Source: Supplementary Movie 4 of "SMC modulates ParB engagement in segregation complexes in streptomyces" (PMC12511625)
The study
The authors work with Streptomyces venezuelae, a filamentous bacterium whose sporogenic hyphae turn into chains of spores. They ask how the condensin SMC relates to the chromosome segregation protein ParB, comparing strains with and without SMC by live imaging and other methods.

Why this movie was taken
It is the wild-type background reference (strain MD100, wt ftsZ-ypet, SMC present) for timing Z-rings; a companion movie shows the strain lacking SMC. One panel: FtsZ-YPet, the fluorescently tagged cell division protein that marks Z-rings (yellow), overlaid on phase contrast (grey). ParB is not labelled here. Hyphae grow in a microfluidic chamber at 30 °C. The printed clock runs from -30 to 210 min over 25 frames, so about 10 min per frame; time 0 is probably when the sporogenic cell stops growing, as in the paper's related figures. The length of the scale bar is not stated for the movie (the matching figure legend appears to give 1 µm). The large dark round object is not identified.

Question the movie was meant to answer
When, relative to growth arrest, and where along the hypha does the FtsZ-YPet signal change?

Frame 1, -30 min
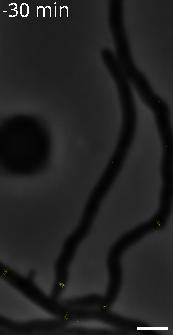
Streptomyces venezuelae grows as long, branching, multigenomic hyphae that extend at their tips, where in Streptomyces generally DivIVA directs new wall synthesis. FtsZ, a tubulin-like GTPase, does two jobs here. In growing hyphae it builds occasional, widely spaced cross-walls that separate compartments without splitting the cells apart. In sporogenic hyphae it is upregulated under developmental control and assembles a ladder of regularly spaced Z-rings. These guide near-synchronous septation into spores, while ParB-organised origins are segregated and SMC compacts the chromosomes so that each compartment receives one. This SMC-containing strain sets the normal timing and placement of that ladder relative to growth arrest, for comparison with the strain lacking SMC.

At -30 min the hypha with the free tip is still in a pre-division state, and probably still elongating, though one frame cannot show growth. Its long distal stretch is smooth and unconstricted, with no assembled FtsZ-YPet beyond a faint speck partway along. The clearest foci lie near its base, at a bend in the neighbouring hypha and along the older filaments below. Such isolated sites probably mark vegetative cross-walls; the basal one may be the septum delimiting the future sporogenic compartment. No ladder has formed. FtsZ here could be scarce or present but dispersed, because the overlay cuts weak signal to nothing.

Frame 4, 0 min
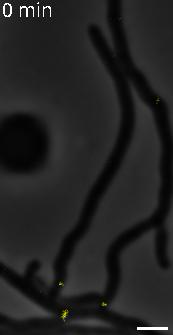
The sporogenic hypha is running down its tip growth before any division ladder forms. Its free tip advances throughout, but each 10 min step is shorter than the last and the final one is small, which fits time 0 as growth arrest. The arrest is local: a new side branch emerges at the neighbour's bend and lengthens at a fairly steady pace, and a stub on the older filament also extends. Nutrients and wall synthesis are therefore not failing everywhere; this tip has probably shut down its own polar growth machinery as part of its developmental programme.

FtsZ-YPet still shows no ladder in the slowing hypha, only the persistent focus near its base, consistent with a delimiting septum. FtsZ turns over at isolated sites elsewhere: the focus at the bend fades as the branch appears, while one on the older filaments brightens, probably as separate cross-walls finish or assemble. Any link between the bend focus and branching is a guess.

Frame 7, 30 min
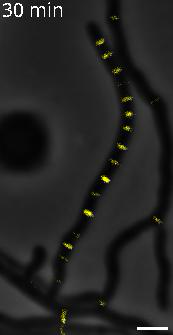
The sporogenic hypha has stopped extending and, within half an hour, gathers FtsZ into a ladder of Z-rings. Its tip holds position while the neighbour's side branch keeps lengthening, supporting a local growth arrest. Assembled FtsZ-YPet first shows at a few weak sites in the middle by 10 min. By 20 min about a dozen bands run from the apical third to near the base, with two faint ones further toward the tip; the stretch nearest the tip gains rings by 30 min, while the most basal sites are still weak or empty. Rising FtsZ probably passes its assembly threshold along the whole compartment, with positioning proteins such as SsgB (known from other work) setting the sites. A dispersed pool may have built up earlier unseen, because the overlay cuts off weak signal; in this strain dispersed FtsZ-YPet was reported to rise about 40 min before growth stops (PMC4852455).

Most mid-hypha bands keep their places, but their brightness is not fixed: the strongest at 20 min dims while its neighbour brightens, probably through subunit exchange and ring maturation. The outline shows no clear constriction, so assembly precedes visible septation. The basal focus fades, possibly because that septum is finishing. The neighbouring hypha gains only isolated foci, including one at its branch point, probably vegetative cross-walls.

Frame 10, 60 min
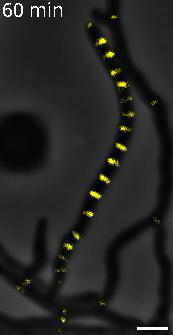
The sporogenic hypha is now completing its ladder rather than choosing many new division sites. Nearly every ring at 60 min sits where a band, often faint, existed at 30 min, so placement was largely fixed early and weak sites are catching up. The gap in the apical third fills by 40 min and is among the brightest rings by 50 min. Faint bands in the basal half also strengthen, leaving ring intensities more even there. The main late additions are at the ends: a weak basal band and a focus near the tip.

Not every ring gains: two or three mid-apical ones stay dim, one weakening to spots at the hyphal edges. That probably reflects exchange of FtsZ subunits with neighbouring rings, not disassembly. No constriction is evident, so septal wall synthesis may be beginning unseen.

Vegetative growth continues around it: the older filament's stub lengthens, and the neighbour buds a new branch close to the arrested tip.

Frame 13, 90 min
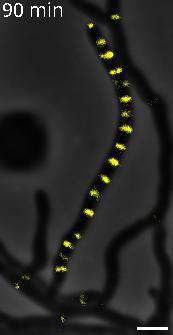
The sporogenic hypha is now holding a finished ladder, exchanging FtsZ within it rather than adding division sites. All of the roughly 17 bands at 60 min keep their positions through 90 min, and even the wider basal interval is not filled, so the number and spacing of future spores now look set.

Occupancy stays dynamic. The dim mid-apical rings recover, strongest by 80-90 min, which supports the earlier reading of subunit exchange rather than disassembly. Their bright apical neighbour meanwhile fades to weak spots at the hyphal edges, as expected for a sparse ring seen side-on. The most basal ring strengthens steadily. Rings probably share a common FtsZ pool while anchoring proteins hold each site, and septal wall synthesis may be under way, though no constriction shows.

Vegetative hyphae keep extending: the neighbour's bud beside the arrested tip grows past it into a branch, the older stub lengthens, and another bud appears far from the tip, on the neighbour's side branch. Their isolated foci come and go without forming ladders, so the response remains confined to the sporogenic compartment.

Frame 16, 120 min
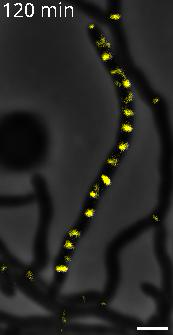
The sporogenic hypha is keeping its ladder in place well after growth arrest, with the same roughly 17 sites still occupied and no new ones added. FtsZ therefore still seems to be sustaining rings rather than dispersing as it would after septation.

Within the rings, FtsZ-YPet keeps redistributing. The mid-apical ring that had faded to edge spots refills by 100 min, then concentrates on one side by 110 min, while the next ring toward the base grows patchy. This strengthens the case for subunit exchange. A thin arc from the ring just apical to it reaches toward the refilled site at 120 min, possibly a short FtsZ filament spanning two sites, but it appears in one frame only. Several bands look more compact, which could mean early inward closure or simply uneven filament clusters; the hyphal outline shows no clear constriction.

Vegetative growth remains active: a hypha enters from the side and reaches the lengthening older stub by 120 min, and the neighbour's bud elongates.

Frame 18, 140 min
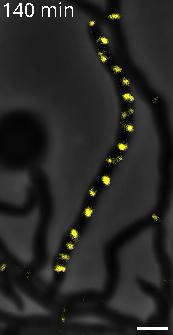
The sporogenic hypha is still dividing on its original plan: all of the roughly 17 Z-ring sites remain occupied at 140 min and none has been added. FtsZ's continued presence this long after arrest suggests that septal closure is unfinished.

FtsZ still turns over within the ladder. The arc seen at 120 min is gone by 130 min, leaving a cross-band that tightens to a compact spot by 140 min, so any filament bridging two sites was short-lived. Two rings further toward the base, a patchy ring thins and then brightens strongly, while the next brightens and then splits into two weak edge spots. A faint basal ring also strengthens. Several apical rings now look narrower than the hypha, which could reflect inward-closing septa, but the fluctuating clusters and lack of a clear constriction leave this unproven.

Around it, vegetative hyphae keep growing: the hypha that reached the older stub turns to grow alongside it, and the neighbour's bud lengthens.

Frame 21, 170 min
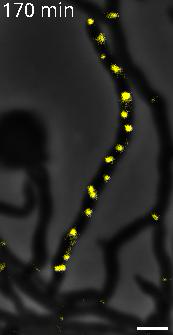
The sporogenic hypha begins to empty individual division sites while most of the ladder persists. The fifth ring from the tip, compact at 140 min, breaks into a haze by 150 min and is gone at 170 min, the first clear vacancy since the ladder filled. Near the base, the third-last ring disperses after 150 min into diffuse signal between its neighbours. Finished septa would lose FtsZ one by one like this. But the total visible FtsZ along the hypha is almost the same as at 140 min, and rings on both sides of the fifth site brighten, so part of it may simply be moving to neighbours; earlier rings also faded and refilled. If this is disassembly it starts late: rings in this strain were earlier reported to last 84 ± 26 min (PMC4852455), and here the ladder has been visible for about 130 min by 150 min.

Elsewhere exchange continues: the third ring from the tip nearly vanishes and then partly returns, while a strong mid-hypha ring shrinks to a small spot and its basal neighbour grows into a bright double spot. The ring that had split into edge spots gathers into one compact focus. Such foci fit narrowing rings or clustered filaments; without clear constriction, closure remains unproven.

Vegetative growth around it is slowing: the bud on the neighbour's side branch no longer lengthens, and only a small new bud appears at the neighbour's lower bend.

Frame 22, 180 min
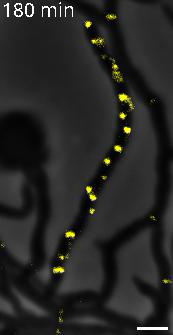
The sporogenic hypha keeps loosening its ladder unevenly. The two sites emptied by 170 min have not re-formed rings: near the base the leftover haze has thinned. In the apical third, the fourth ring breaks into a streak extending toward the vacant fifth site, the sixth sends a similar tail along one edge toward the seventh, and the third is reduced to faint traces. A mid-hypha ring also dwindles. Such streaks suggest that FtsZ filaments are spilling out of their rings, either on the way to release or to feed a neighbouring site; the total visible FtsZ has dropped only slightly, so both remain open.

Other sites are reorganising rather than emptying. Just apical to the thinning basal haze, a compact focus becomes a bar across the hypha, so a small spot need not mean a nearly closed septum. Another focus shifts to the opposite side, probably through filament turnover around the circumference. The mid-hypha double spot resolves into two spots set obliquely across the hypha, like a tilted or patchy ring. Most sites remain occupied without clear constriction, so septation is probably still unfinished.

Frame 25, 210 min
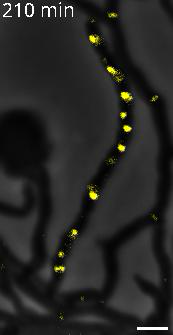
The sporogenic hypha is emptying its ladder site by site as the movie ends, with disassembly under way but incomplete: about ten of the roughly 17 sites still hold clear FtsZ. The mid-basal stretch empties most. Two rings on either side of the oblique pair still glow at 190 min, one after brightening briefly, then fade at 200 and are gone by 210 min. The third ring from the tip returns as a spot at 190 min and is then lost. Another mid-hypha ring drops to a haze and does not recover, and the tip ring dims to traces. Strong rings persist beside empty sites, so bleaching alone is unlikely. Total visible FtsZ has fallen only by about a quarter since 140 min, and the oblique pair stays bright while both its neighbours vanish. Finished septa may release FtsZ at different times, with surviving rings recapturing some of it; the last losses cannot be tested for refilling.

Other sites still reorganise: the apical streak gathers into a bright focus with a hazy flank, and the oblique pair becomes mainly one spot. The basal haze forms no ring.

The lack of clear constriction does not exclude closed septa: bright rings partly hide the outline, and spores of this strain round up about an hour after the rings disappear (PMC4852455). Here the ladder appears within 30 min of growth arrest, fills by about 60, holds until roughly 150, and is partly dismantled at 210 min.

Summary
Streptomyces divides a multigenomic sporogenic hypha into spores by assembling many FtsZ rings almost together, each a guide for septal wall synthesis. From -30 to 0 min this hypha's tip advances in shrinking steps, with only isolated FtsZ-YPet foci, including one at its base that may mark a delimiting septum. FtsZ gathers mid-hypha by 10 min and forms a ladder by 20-30 min. Weak sites fill and end sites are added until about 60 min, giving roughly 17 rings. Positions then hold while brightness fluctuates, probably through subunit exchange at anchored sites; total visible FtsZ is flat from about 80 to 140 min. From about 150 min individual rings disperse, and by 210 min the mid-basal stretch is largely empty while other rings stay bright. This fits staggered release from finished septa, perhaps with recapture by surviving rings, but no clear constriction shows closure and bright rings partly hide the outline. Neighbouring vegetative hyphae extend and branch well after this tip arrests, so its arrest and ladder are a local developmental programme; the visible branches slow from about 130-160 min.

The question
The movie answers this clearly for ring assembly and partly for ring loss. If time 0 is growth arrest, assembled FtsZ-YPet appears within 10 min afterwards, first in the middle of the sporogenic hypha. Bands span the apical third to near the base by 20 min and come close to the tip by 30 min, and the ladder is nearly complete by 60 min. It persists to about 150 min. Site-by-site loss then becomes visible: an apical-third site is vacant at 170 min, a near-basal ring has dispersed, and more mid-hypha rings are gone by 210 min. Complete disassembly falls outside the movie. The overlay cuts off weak signal, so the dispersed FtsZ rise reported about 40 min before arrest in this strain could be present unseen; rings were then reported to last 84 ± 26 min (PMC4852455), less than here. One hypha cannot give variability or the effect of SMC: the companion hypha lacking SMC already shows faint bands along much of its length by 10 min and keeps many at 210 min, but that is also one hypha. ParB and DNA are unseen.

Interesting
First, the ladder becomes uneven rather than fading evenly. From 140 to 210 min several rings vanish while others, including the sixth from the tip and the oblique pair, brighten, and total visible FtsZ falls only by about a quarter. Surviving rings may recapture FtsZ from sites that finish first. A ring's strength at 30 min does not predict whether it remains at 210 min. Confidence in the pattern is good, in recapture low, since the brightest pixels are saturated. In another SMC-containing strain's movie, septal wall dye appears around 120-150 min, close to the first losses here. Imaging FtsZ and wall dye together in many hyphae would test whether closure triggers loss.

Second, rings fade, refill and become lopsided without changing site. This suggests FtsZ exchange around durable anchors. I am confident of the fluctuations but only moderately of the mechanism, since focus also affects brightness. Photobleaching recovery, faster three-dimensional imaging and co-labelled SsgB could separate these.

Third, vegetative FtsZ foci recur at nearly fixed places, including the neighbour's branch point from -30 to 210 min despite fading near 0, 100 and 190 min. In other work cross-walls often lie at branch points (PMC7968930), and such sites may retain or repeatedly recruit FtsZ. I am fairly sure of the recurrence, unsure of the cause; membrane dye with longer imaging could show whether septa there are finished.

